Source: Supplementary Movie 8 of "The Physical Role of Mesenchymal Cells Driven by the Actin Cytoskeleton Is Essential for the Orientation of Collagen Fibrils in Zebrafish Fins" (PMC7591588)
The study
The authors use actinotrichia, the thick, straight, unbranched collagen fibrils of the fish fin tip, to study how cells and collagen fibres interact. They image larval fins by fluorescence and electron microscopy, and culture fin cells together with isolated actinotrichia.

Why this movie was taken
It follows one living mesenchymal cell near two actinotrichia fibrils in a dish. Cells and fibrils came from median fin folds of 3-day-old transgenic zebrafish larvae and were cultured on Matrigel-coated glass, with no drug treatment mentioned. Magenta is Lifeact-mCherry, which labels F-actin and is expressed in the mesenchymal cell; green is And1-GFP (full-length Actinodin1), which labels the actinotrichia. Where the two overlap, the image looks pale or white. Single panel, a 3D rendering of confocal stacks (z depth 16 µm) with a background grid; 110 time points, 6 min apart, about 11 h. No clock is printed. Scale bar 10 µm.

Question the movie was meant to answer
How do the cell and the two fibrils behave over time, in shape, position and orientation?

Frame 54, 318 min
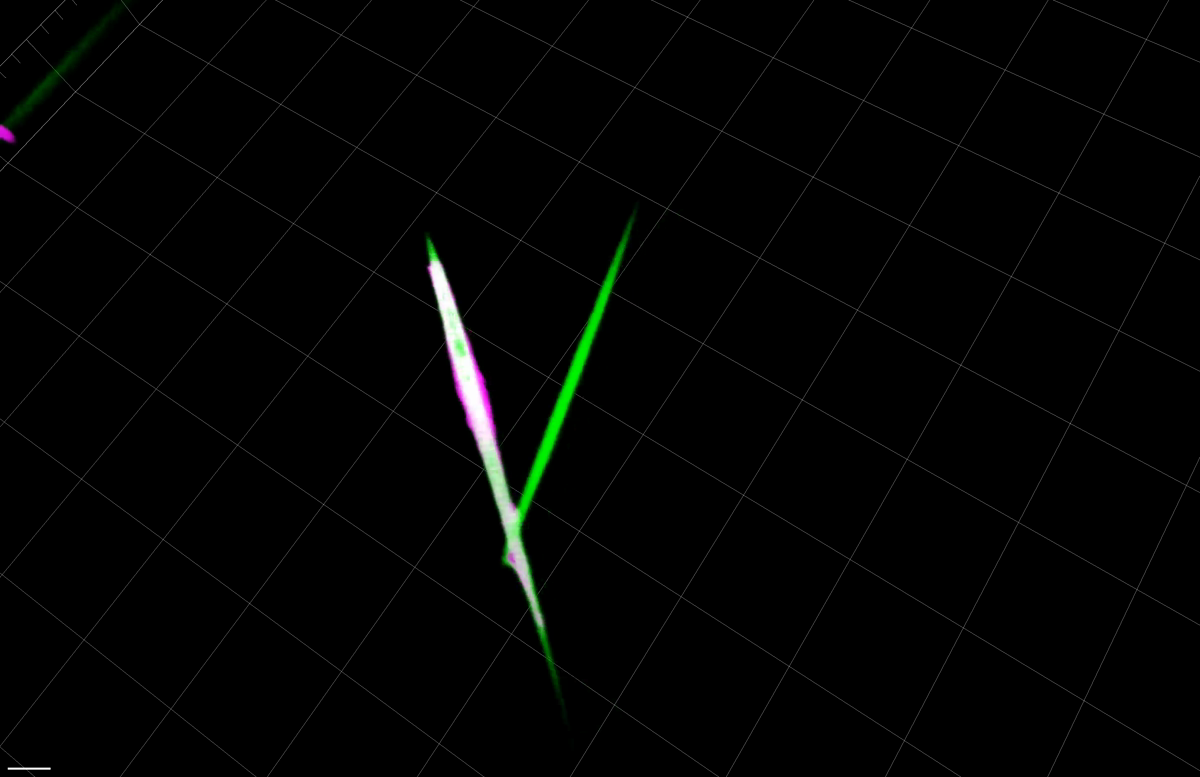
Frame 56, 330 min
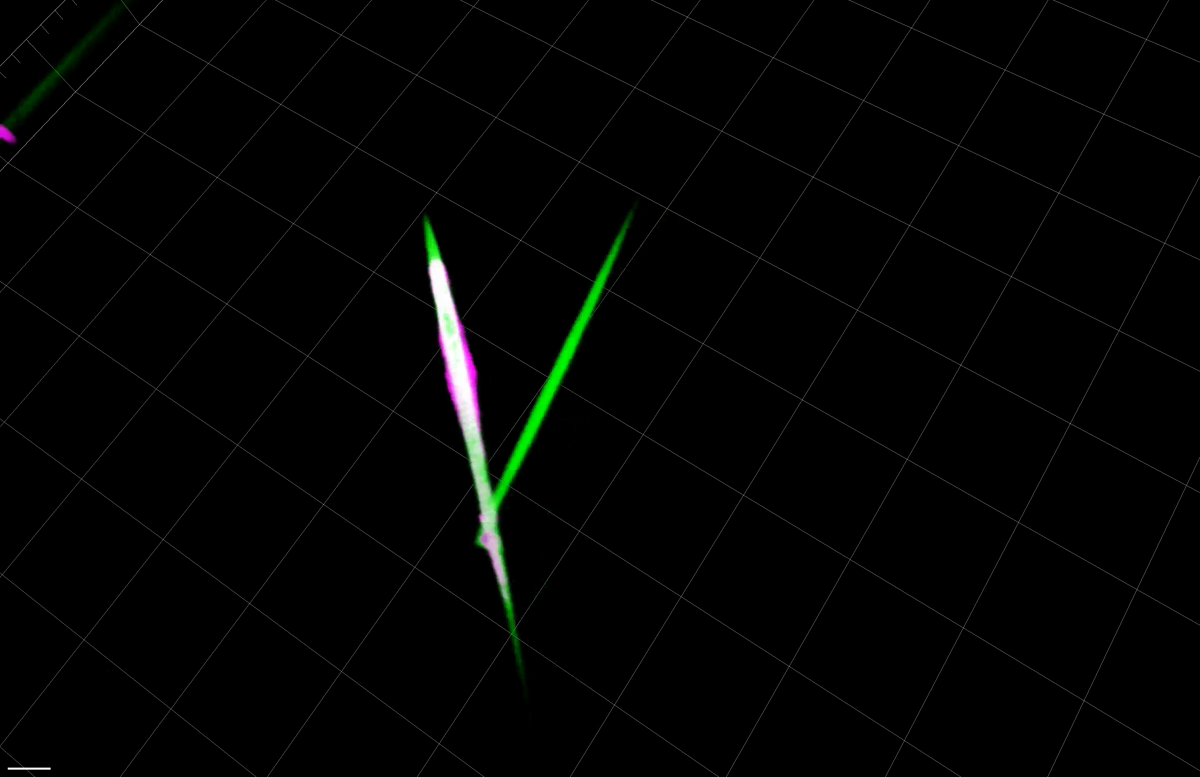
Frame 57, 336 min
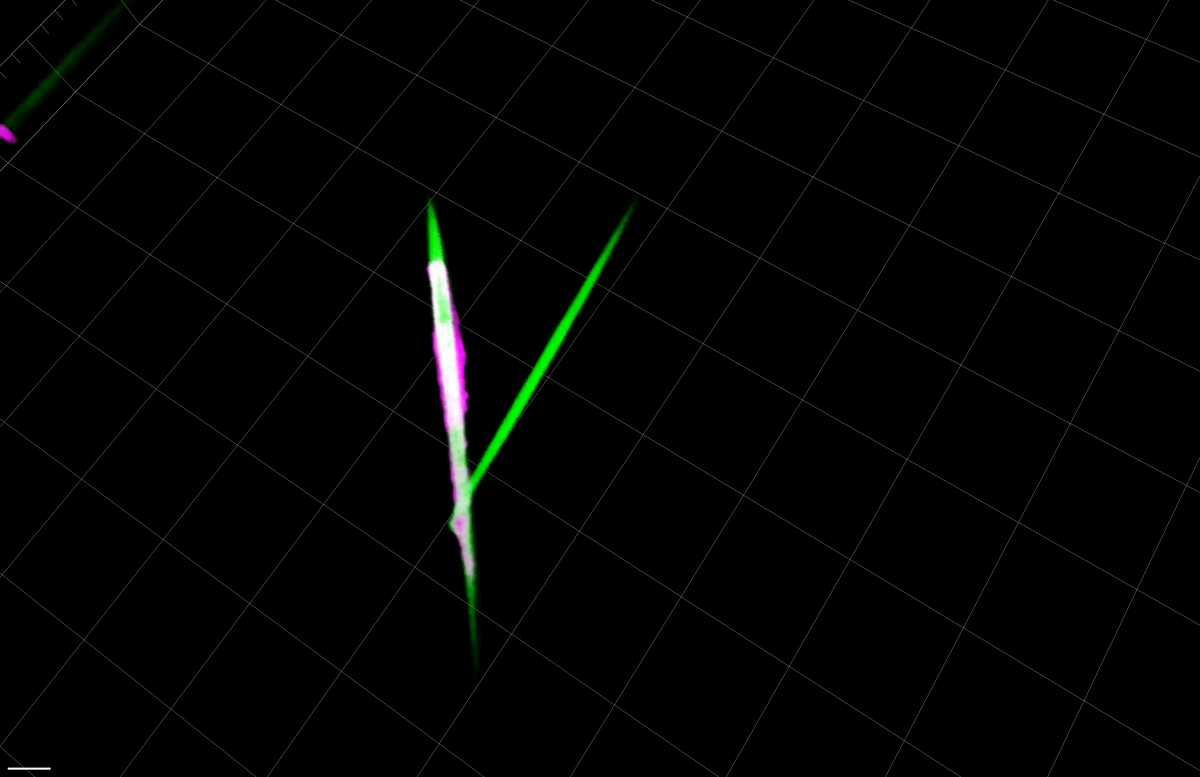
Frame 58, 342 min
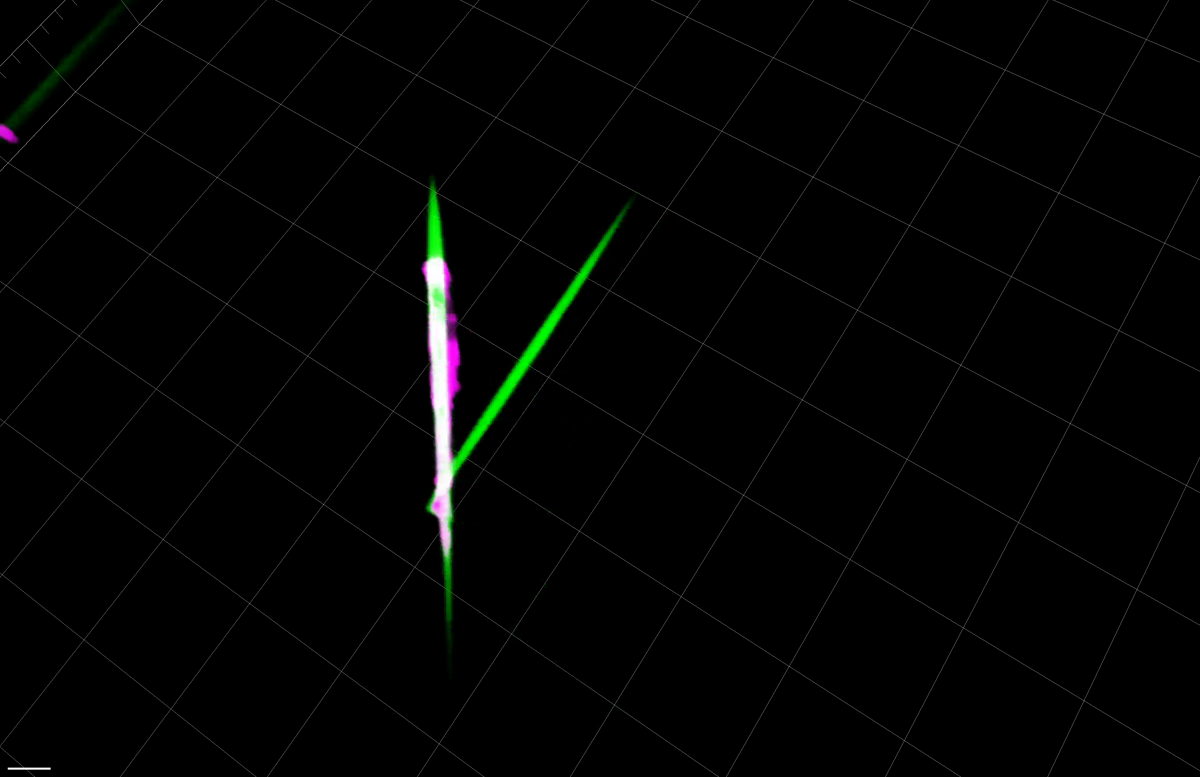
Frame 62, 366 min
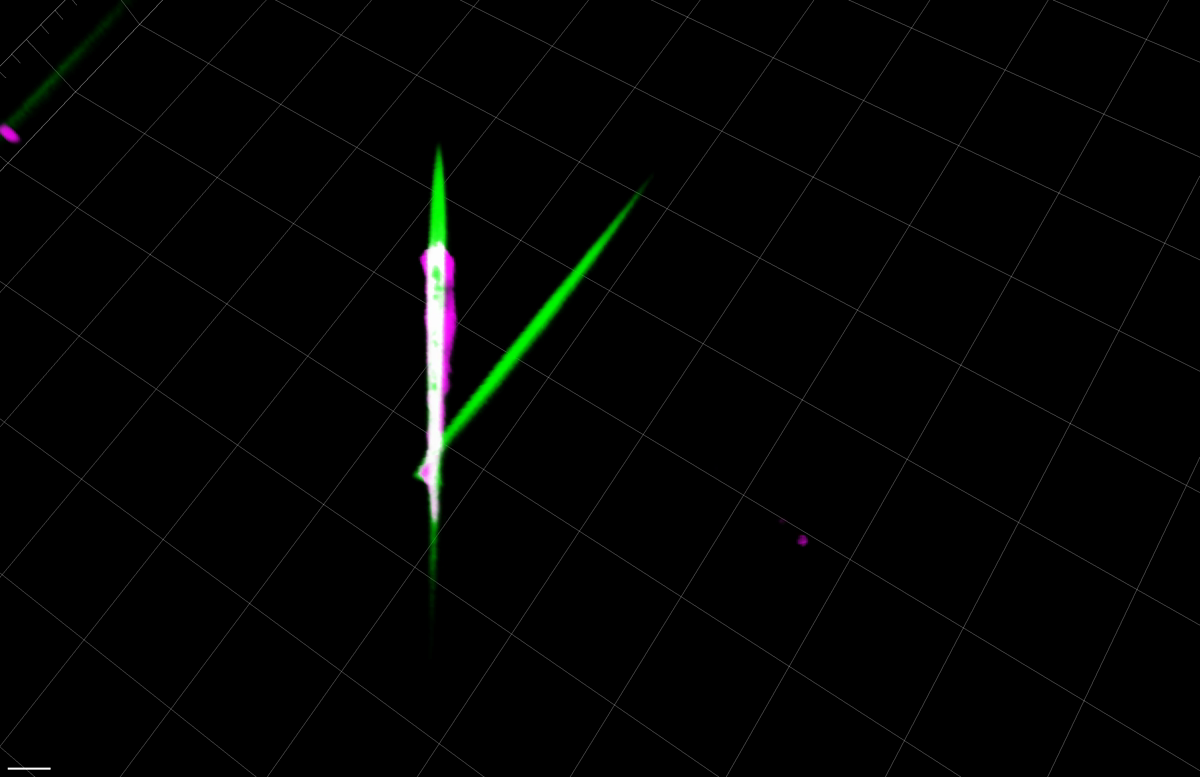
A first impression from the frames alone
Fibril is hauled lengthwise past a nearly stationary rear edge while both rods swing as a clamped pair. Seen: the bare fibril tip slides out past the cell's rear, which holds its place in the dish until about 348 min. The cell shortens from about 88 to 63 µm, the crossing stays at the same point on both rods, and a Lifeact spot sits beside the stub. Lifeact flares like a collar at the rear edge from about 342 min. A similar slide recurs around 550–590 min. Inference: the front clamps fibrils and the rear grips Matrigel, so contraction transports collagen rods axially. That is a different activity from rotating them and could position actinotrichia lengthwise in a fin.

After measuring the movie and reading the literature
Fin cell inches a collagen rod lengthwise
One fin cell in a dish shortened twice while one of its ends stayed almost still, and both times the collagen rod it wraps slid lengthwise out past that end, after which the cell crept back over the bare rod.

Neither substrate grip nor the motor driving the slide can be tested in this movie, and the one other time-lapse gave no clean repeat. What follows is one cell, with two episodes.

From about 306 min the cell shortens from roughly 100 to 67 µm, and the rod it wraps slides out past its upper end until some 22 µm of tip is bare. In the first 42 min the tip travels 16 µm while the edge moves under 4 µm; then the edge starts to follow. The rod also swings by about 16 degrees, but keeps passing through one point about 4 µm inside the edge. The upper end thus behaves like a sleeve fixed in the dish.

Both rods move as one piece. Their angle stays at 36-37 degrees, and the distances from crossing to tips change by about 6 µm at most, while the distance from crossing to the upper cell edge shrinks by 27 µm. Tilt or fading cannot produce that, although the lower rod end does dim. Stage drift is unlikely.

At 546-588 min it happens again: the tip advances 9.5 µm, the edge 0.7 µm, and the cell shortens by 16 µm. After each episode the edge creeps over the bare rod, by 24 and 7 µm. The first reader's 'rear' is therefore the leading pole: tip and edge both end about 49 µm further on, about 32 µm of it in the two strokes.

Some measurements do not fit a simple contraction cycle. After the first stroke the rod goes another 8 µm while the cell lengthens and the rod shifts relative to the crossing, so the clamp is temporary. An early 10 µm drift had no stroke, and mild shortening at frames 19-43 gave no slide. The collar partly reflects the tapered rod.

Contraction between a grip near the crossing and a still pole remains the best account, at 0.65. The paper's wrapping, actin rings, pFAK and blebbistatin results fit it, but none tests sliding. A pull by an unlabelled cell is the main rival: keratinocytes could not be completely separated, and rod 2 swung earlier without Lifeact along it.

In Video 9 a rod may be drawn about 8 µm into a cell, the opposite sense, while swinging.

The paper reports the angle closing and shows 0, 430 and 630 min, skipping both strokes. Cyclic pulling of collagen fibres by fibroblasts is known, and actinotrichia shift distally in fins. What is left as new is a rigid, cell-length rod sliding through its cell past a still pole.

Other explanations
1. An unlabelled cell or the matrix pulls the rod and the labelled cell bunches passively. For: keratinocytes could not be completely separated; rod 2 swung about 20 degrees at 140-220 min and back at 246-258 min with visible Lifeact only at the crossing; rod 1 still advanced about 8 µm in frames 62-72 while the cell lengthened. Against: 2 of 2 episodes coincide with shortening and a still pole, then re-extension. About 0.2.
2. The upper pole detaches and retracts along the rod while unrelated rod drift cancels its motion. Against: edge 0.7-3.7 µm versus tip 9.5-16.3 µm in two episodes; pivot rms 0.16 µm; little debris drift. About 0.05.
3. Tilt, fading, threshold or rendering. For: lower end dims, visible length falls about 10%. Against: crossing-to-tip changes by 6.3 µm at most while crossing-to-edge falls 27 µm. About 0.03.
4. Plain migration along a rod less firmly anchored than the cell. This is a plainer wording of the best explanation, not a separate mechanism; it lowers novelty.

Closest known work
Nearest opened: PMC2764386 (passages read): fibroblast pseudopods pull single collagen fibres towards the cell body, and it cites Meshel et al. 2005 (original not opened) for 'hand-over-hand' cycles of extension, attachment, retraction and release driven by actomyosin. Same: cyclic extension and contraction moving collagen. Left as new: a cell-length rigid rod sliding through the enveloping cell past a still pole.
PMC7591588 (opened): same cell and rods; reports alignment, not axial sliding.
PMC11409509 (opened, passages): actinotrichia move to the distal fin tip in living fins; tissue scale, days, no single-cell pulling in the passages read.
Abstracts or openings only: PMC4799373 (fibroblasts tow matrix in repair), PMC7374753 (lateral protrusions pull neighbouring fibres), PMC13573005 (actinodins and actinotrichia pattern). Seven searches found no report of the slide; the search covers only open titles and abstracts.

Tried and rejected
First tracking script cut off the lower rod end because the axis origin drifted; its rod lengths and crossing were discarded and a check used instead (its upper tip positions agree with). Single-frame jumps in a check (e.g. frame 69 lower cell edge) are threshold gaps and not used. Pivots outside the stroke lie deeper in the cell for frames 1-52 (rms 0.37-0.70 µm), but frames 62-72 give a similar pivot (437,267; rms 0.31) over little rotation, so the pivot is not unique to the stroke. After frame 86 the rods merge and rod-2 angle and crossing are unreliable. Total Lifeact was not measured because the display saturates. The kymograph in a check failed and was replaced in a check. Drift, duplicates and foreshortening were checked and do not explain the slide.

